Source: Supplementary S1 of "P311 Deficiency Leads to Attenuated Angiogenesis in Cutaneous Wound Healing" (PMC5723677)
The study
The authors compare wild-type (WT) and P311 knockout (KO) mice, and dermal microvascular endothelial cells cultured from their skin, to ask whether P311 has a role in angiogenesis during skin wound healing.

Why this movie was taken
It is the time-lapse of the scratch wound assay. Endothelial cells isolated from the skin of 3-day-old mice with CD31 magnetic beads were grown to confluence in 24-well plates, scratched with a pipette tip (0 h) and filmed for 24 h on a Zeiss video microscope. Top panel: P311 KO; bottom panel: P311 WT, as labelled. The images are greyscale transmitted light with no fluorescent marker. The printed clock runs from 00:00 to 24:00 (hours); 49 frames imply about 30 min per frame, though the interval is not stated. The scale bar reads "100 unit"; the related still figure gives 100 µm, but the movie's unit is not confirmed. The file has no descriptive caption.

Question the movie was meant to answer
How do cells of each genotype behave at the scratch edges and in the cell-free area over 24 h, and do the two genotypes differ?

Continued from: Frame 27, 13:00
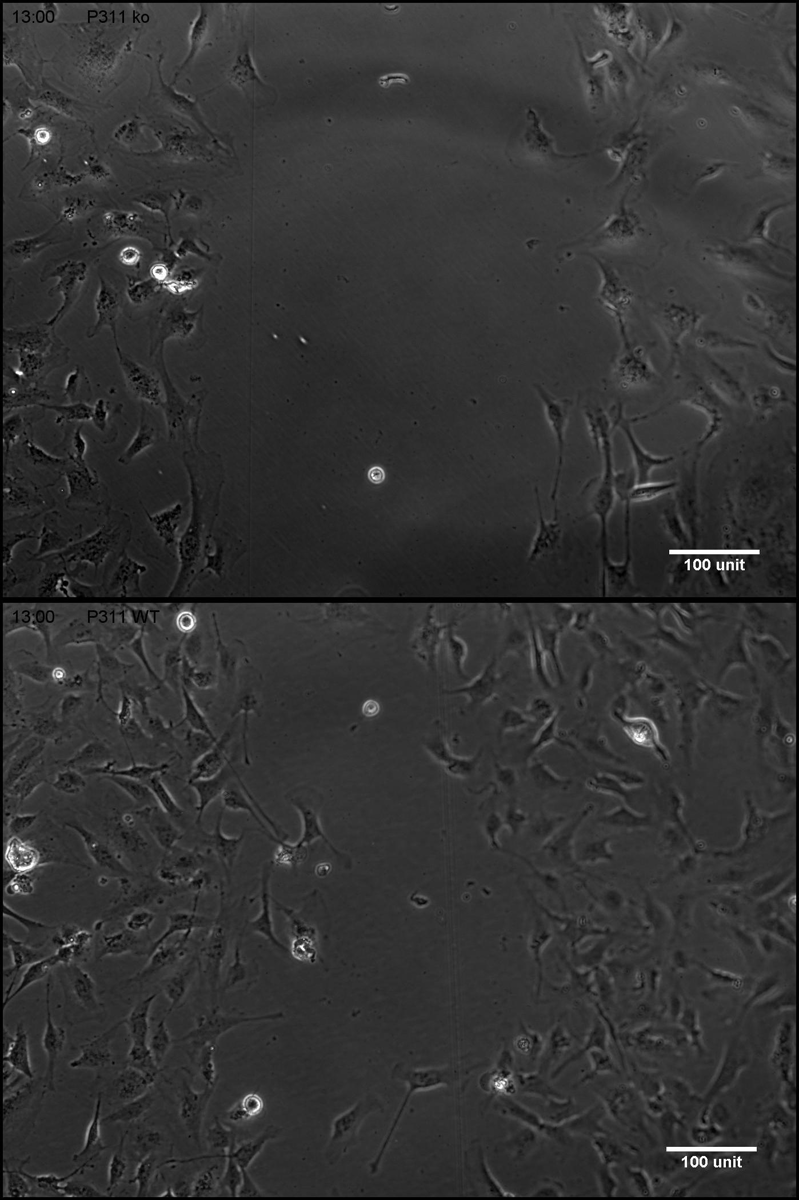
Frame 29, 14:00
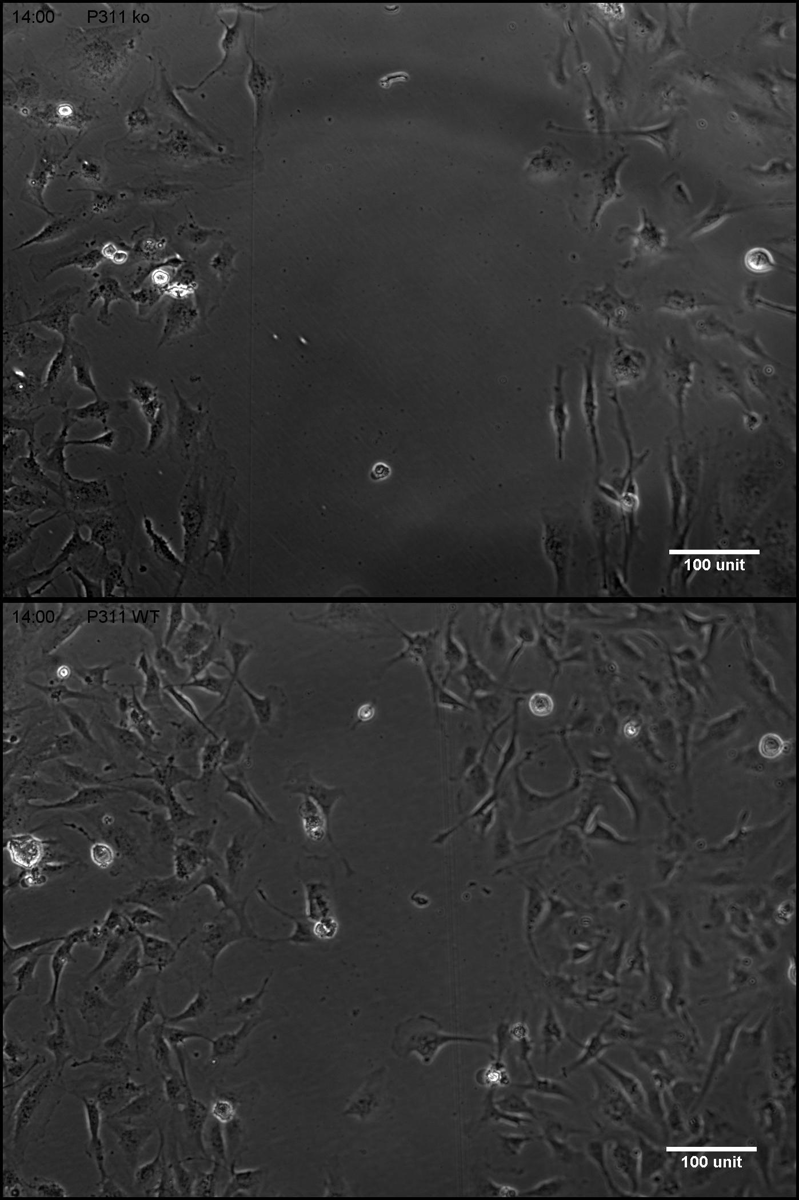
WT cells are holding and slightly extending their lead, but individual polarity is still unstable. The low mid-gap cell releases its tail by 13:30, supporting a delayed rear adhesion, then reverses: by 14:00 its broad lamella faces back into the gap while a thin process links it to the right margin. Above, a right-edge spindle extends about 50 units inward, and the lower left leader carrying bright material advances modestly. The upper leader gathers nearby bright bodies onto itself, perhaps by adhesion or engulfment of dying cells, as endothelial cells can do elsewhere. Its follower withdraws the long process that had reached it.

In KO, the upper right-edge cell loses its tail and becomes compact, without further gain, while lower spindles remain parallel to the wound.

Division continues: a rounded KO left-edge cell is a doublet by 14:00, and a WT far-left doublet at 13:30 has respread. The round WT gap cell again puts out a short process, so it remains responsive.

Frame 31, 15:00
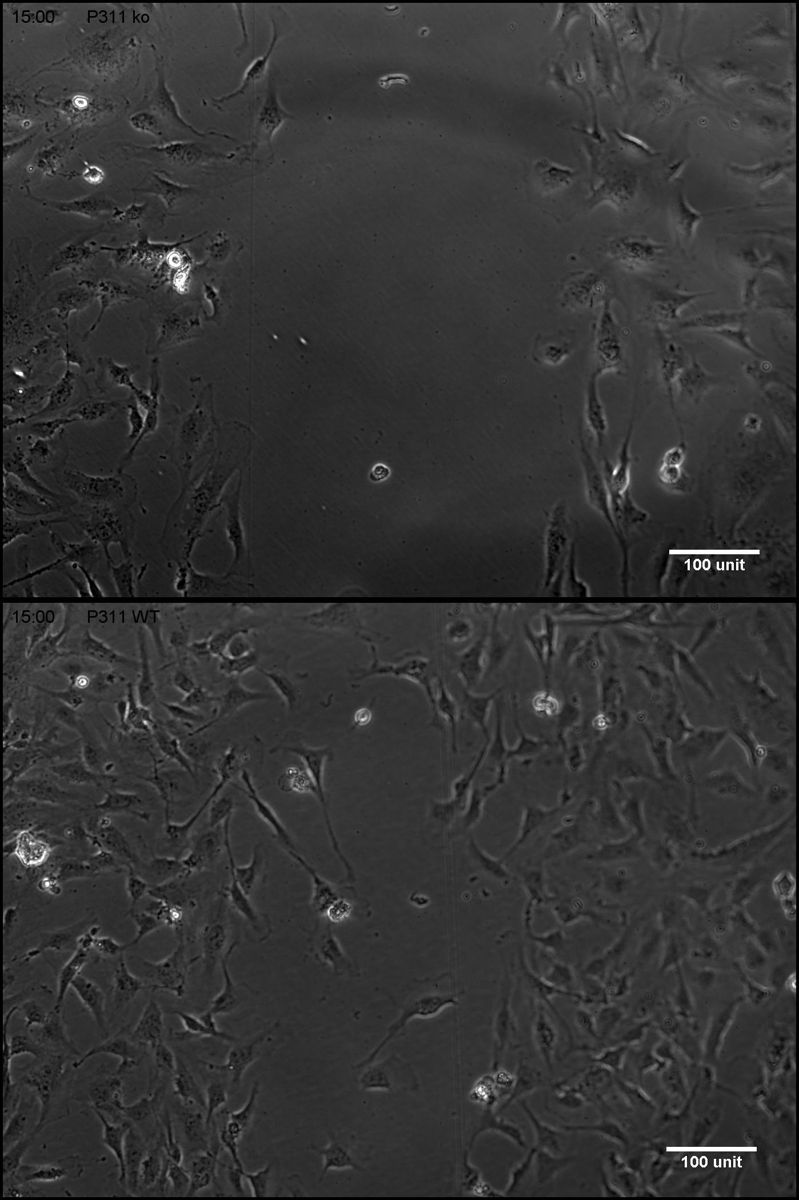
WT cells are now narrowing the wound from both sides high in the gap. A right-edge cell there elongates inward by roughly 35 scale units as a left-edge cell advances, bringing the closest fronts within about 100 units, against about 300 in KO. Lower down, a follower stretches until it appears to touch the leader carrying bright material, forming a loose chain, though whether adherens junctions link them is unclear. The upper leader draws out a thin process more than 100 units long while its bright bodies sit beside it, so my engulfment idea remains unproven. The low mid-gap cell releases the right margin, then turns its body back toward it, leaving a tail: polarity has reversed again.

KO lower-left cells push broad lamellae about 20 units inward, but a right-edge spindle shortens and shifts along the margin. The KO left-edge doublet respreads and a lower-right cell rounds into a doublet, so division continues; a rounded upper-right WT cell becomes lobed too.

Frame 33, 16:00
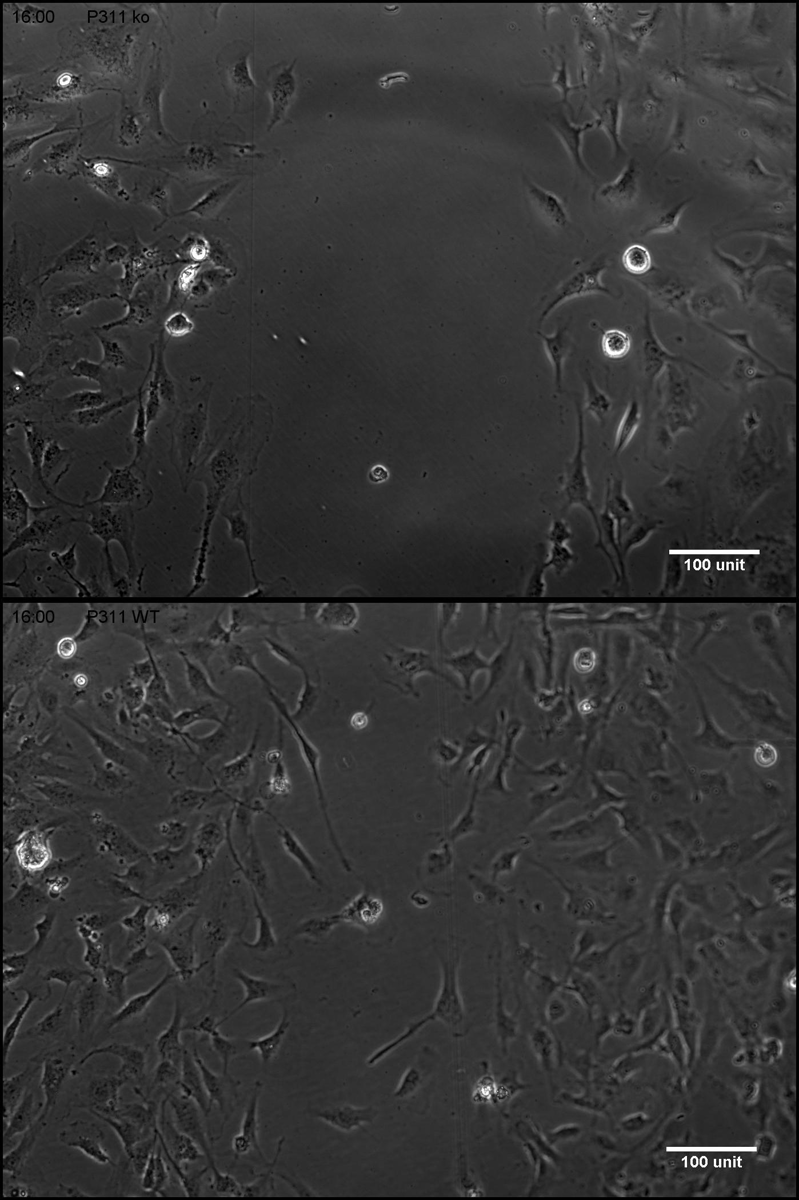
Division dominates this hour in both genotypes, while neither front closes much more of the gap. Three KO margin cells round up by 16:00, one on the left and two on the right, and the KO doublet seen at 15:00 has respread by 15:30. Rounding probably trades adhesion and migration for a mitotic shape, so these cells temporarily stop advancing. In WT, the upper-right lobed cell flattens, a nearby cell rounds and shows a metaphase-like bar, and a lower-right round cell becomes a doublet within 30 min.

WT migration is still individual: the follower detaches from the leader carrying bright material, so their chain was transient. A very long WT spindle, probably the upper leader, now lies apart from the bright bodies, further weakening my engulfment idea. The low mid-gap cell keeps shifting toward the right margin while its tail stays anchored.

A KO lower-left cell pushes a lamella about 20 units inward, drawing out a long tail, but KO fronts remain nearly 300 units apart, against roughly 100 in WT.

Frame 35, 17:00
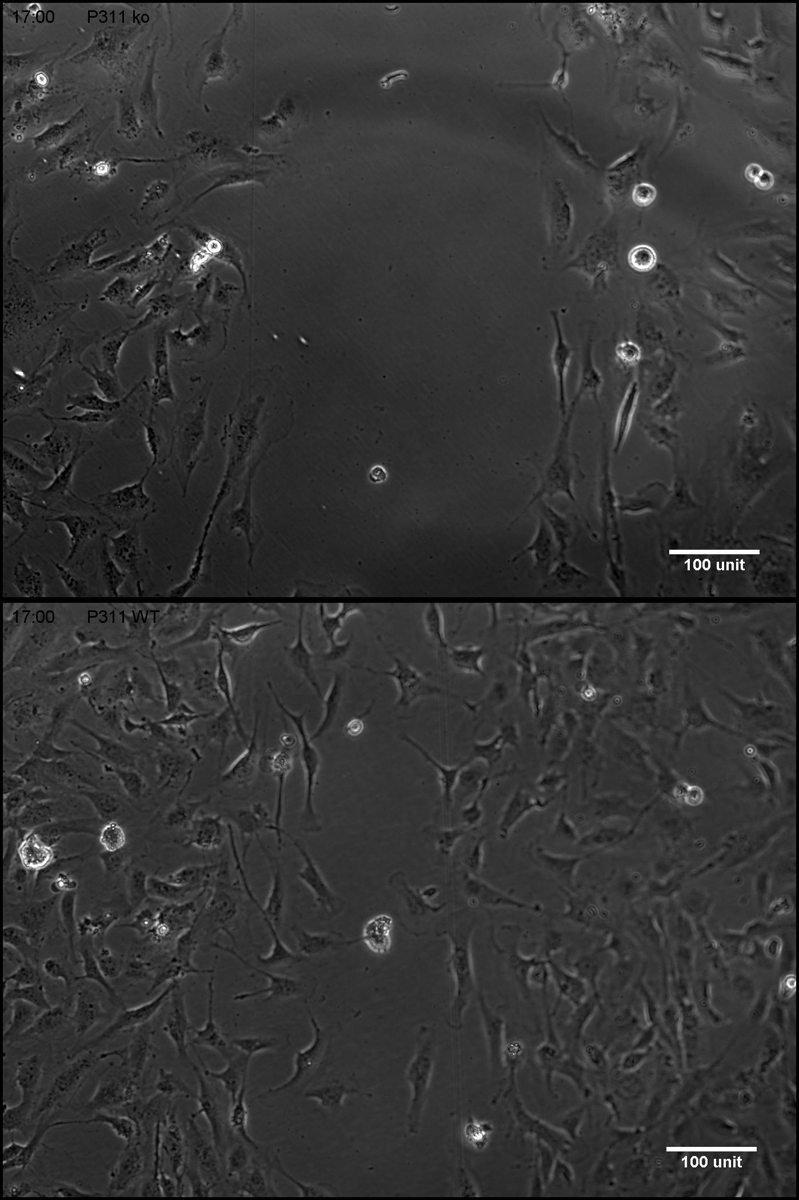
Mitosis continues to feed both margins, and the KO cells make a strong showing, so lack of division looks unlikely to be the main reason their gap lags. The rounded KO left-edge cell becomes a doublet by 16:30 and has flattened by 17:00, while the lower right one splits but remains partly rounded. An upper-left KO leader rounds and begins respreading within the hour, probably another mitosis. The upper right-edge round cell, however, has not divided, suggesting slower mitotic progress or detachment.

In WT, a cell at the top of the gap becomes a doublet, then two spread cells, placing daughters directly in the open space. The low mid-gap cell frees its anchored tail and elongates along the right margin, while the long upper spindle shortens. The bright-laden leader compacts into a granular, lobed body, possibly mitotic or dying.

KO lower-right cells spread about 30 units inward, but the leading spindle stays parallel to the wound. The closest fronts remain roughly 270 units apart in KO and 100 in WT.

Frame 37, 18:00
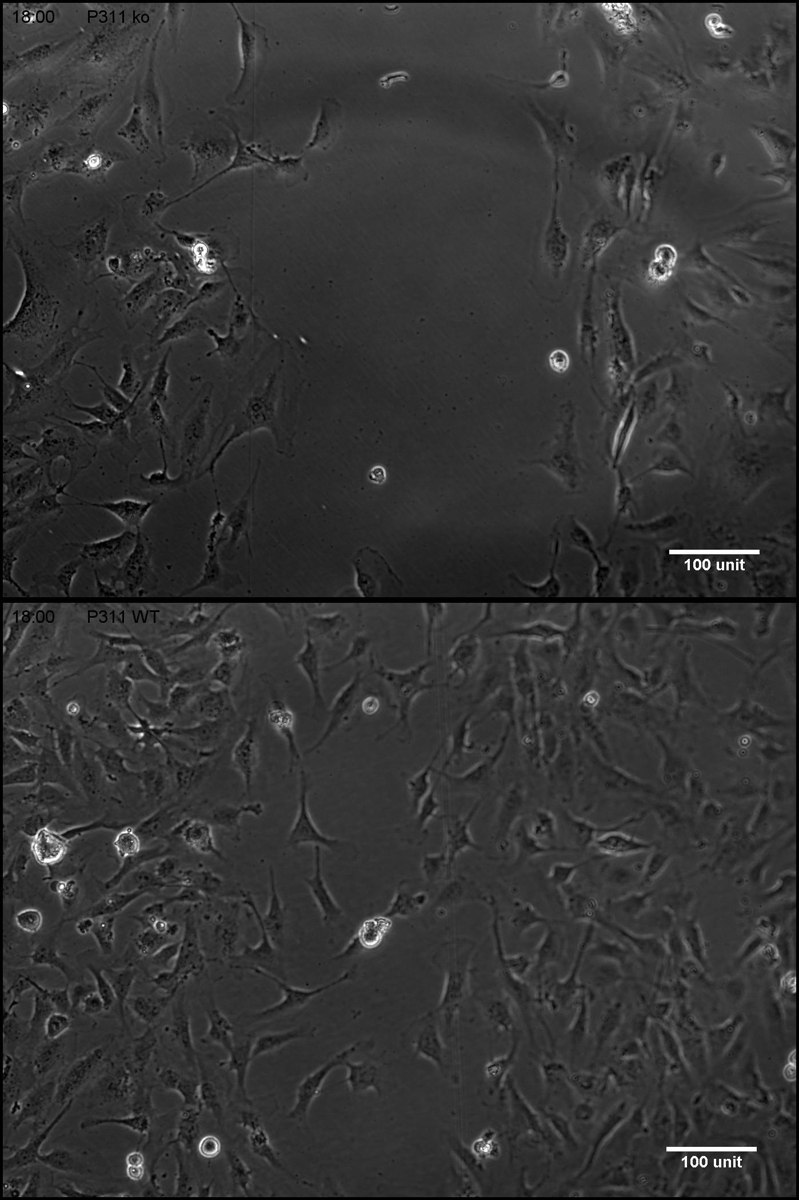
WT cells now begin to link the two margins. A right-side cell stretches inward and a left-side follower crawls up beneath the bright-laden cell, so the three appear to touch; lower down, opposing cells lie within roughly 40 scale units. The bright body stays granular and yields no daughters, making death or carried debris likelier than mitosis. The long upper WT spindle crawls along the wound, then broadens at its front, probably as Rac-driven protrusion widens.

KO cells also gain ground: an upper-left cell moves about 45 units inward and the broad lower-left leader shortens its tail, leaving the closest fronts roughly 220 units apart. The lagging KO right-edge cell becomes a doublet by 17:30, so slow mitosis now looks likelier than detachment. Nearby, paired spindles replace another rounded cell, but the leading spindle rounds up, pausing its migration.

A WT upper-left cell becomes a doublet and respreads within the hour, so division still feeds both sheets.

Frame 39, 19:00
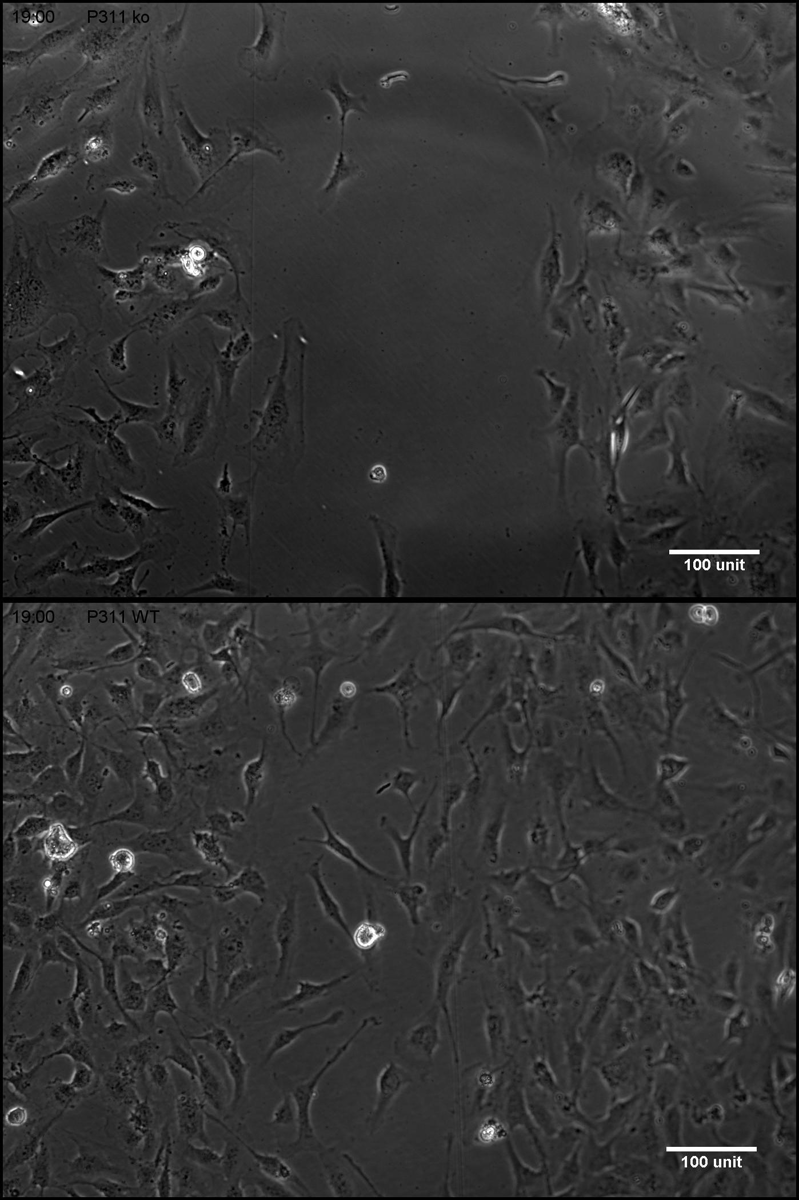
WT cells are now bridging the wound rather than only approaching it. The long upper WT spindle narrows, crawls about 45 units inward, and its front appears to reach a right-side cell, while its follower touches the bright-laden body. Whether VE-cadherin stabilises these contacts cannot be told here. Lower down, a leader draws out a long process that brings opposing cells within about 30 units.

KO cells make their best invasion so far: two upper-left cells move out from the margin, the trailing one by roughly 50 units, joined by a thin process, while a right-edge cell opposite elongates into a spindle. The local gap falls to about 130 units, but remains near 250 lower down. KO cells can therefore invade open substrate, though in this well they do so later and in scattered places; P311 loss or sparser neighbours could explain that.

The rounded KO leading cell is replaced by two small cells, so its pause was probably mitosis. The larger KO doublet flattens within 30 min, and WT doublets respread equally fast, so post-mitotic spreading looks similar.

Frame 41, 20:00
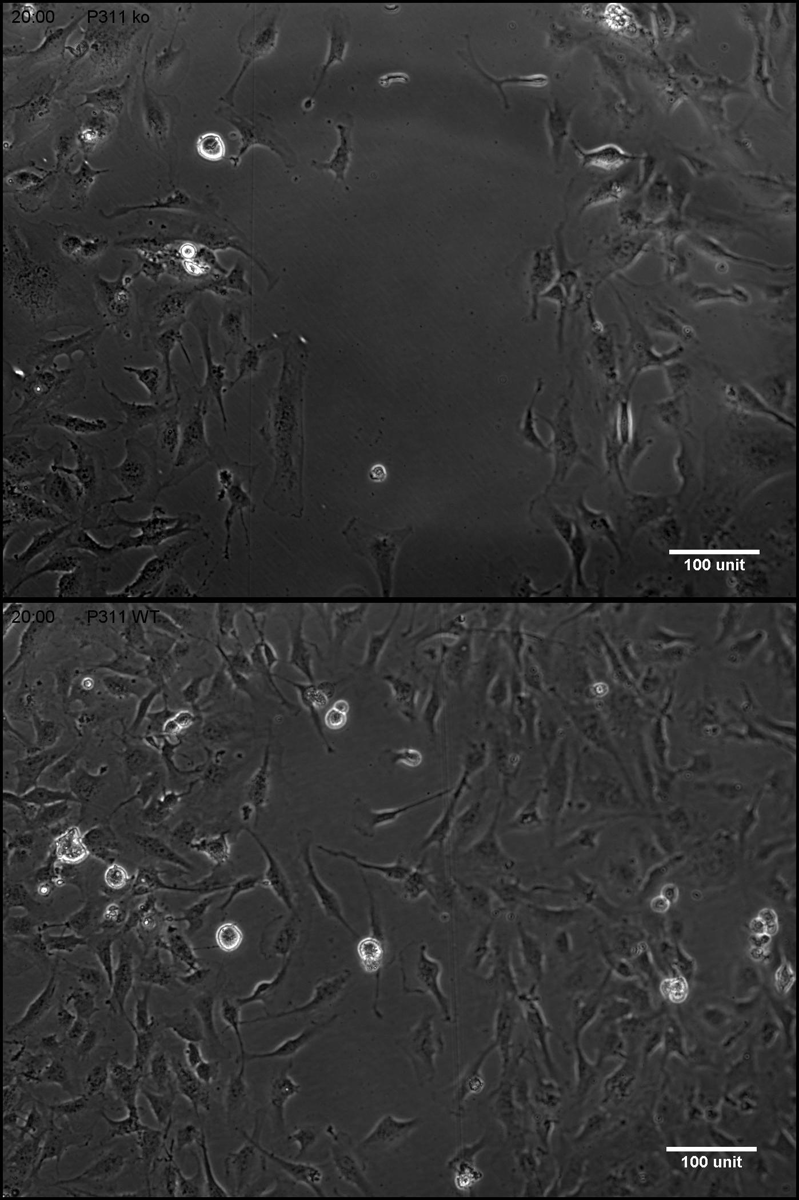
The WT cells keep their cross-wound contacts, while in KO the two foremost invaders fall back although the rest of the margin still gains. The long upper WT spindle draws its body onto the right-side cell it had reached, trailing a tail, so that contact lasted the hour. The bright-laden cell is now a slender spindle with long processes at both ends. It is therefore alive and probably carrying a rounded body, which makes my reading of it as dying unlikely. The lower leader's long process is gone, so bridging remains patchy.

In KO, the two upper-left invaders separate. One moves back along the wound and the other shortens without advancing, while the process opposite stays extended toward them, so the local gap widens only slightly, to about 150 units. The broad lower-left leader stretches parallel to the wound and a low gap cell spreads; average open width falls by about 30 units, so individual retreat does not stop the front.

Mitosis probably continues in both: a KO upper-left cell and a WT left-margin cell round up, and WT doublets form on both sides. Near the top of the WT gap, an apparent doublet may instead be a rounded cell beside an older bright body.

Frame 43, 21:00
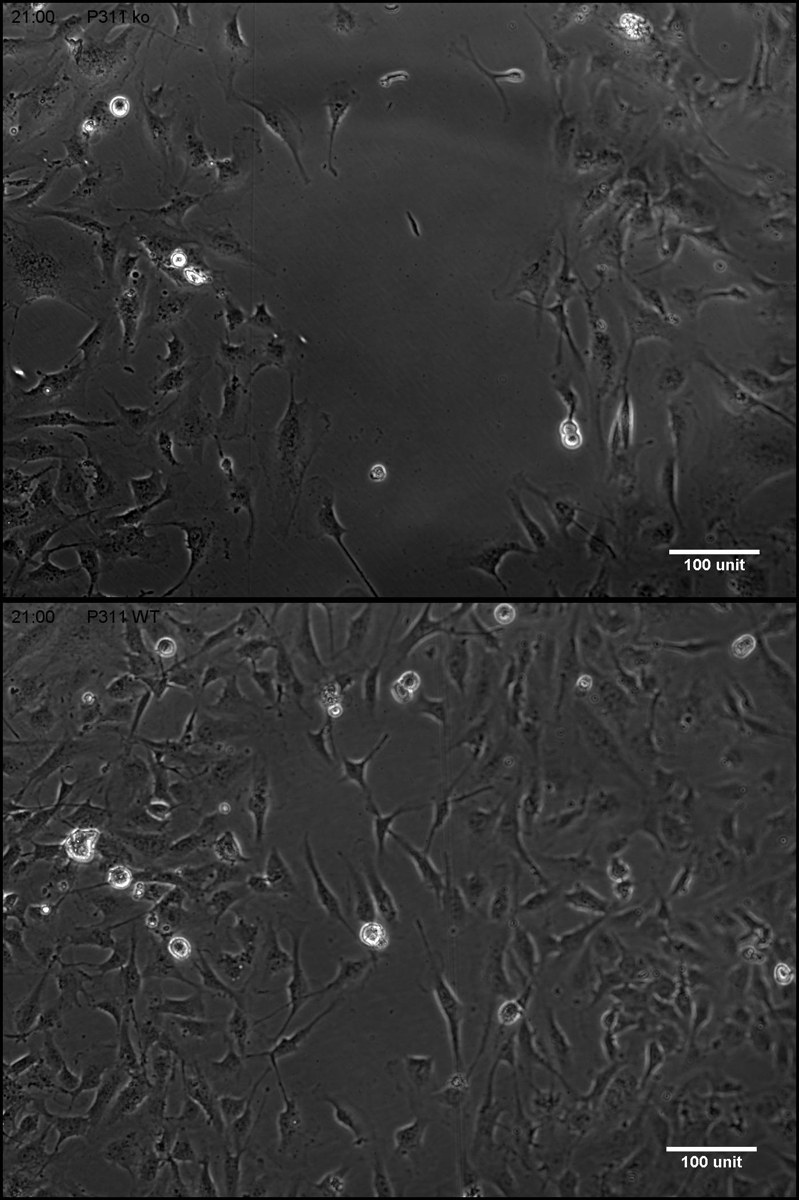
WT cells now link the margins through a chain of branched cells high in the gap, whereas KO cells still migrate with poor inward bias. A compact bright WT cell there, which I had not tracked, probably elongates within 30 min and branches by 21:00. It reaches the long spindle's neighbours, though stable junctions remain unproven. Lower down, a right-side WT cell stretches to about 180 units along the wound. The bright body now sits against two spindles, so which cell carries it is unclear.

In KO, an upper-left cell lengthens about 40 units inward, but the low gap cell crawls back toward the left margin, trailing a long tail. Broad right-edge cells appear opposite, leaving about 130 units locally but over 200 higher up.

Rounded cells in both genotypes flatten quickly, probably after mitosis, and a KO right-edge doublet forms. The larger half of the WT apparent doublet disappears while the small bright body stays, supporting two unrelated bodies.

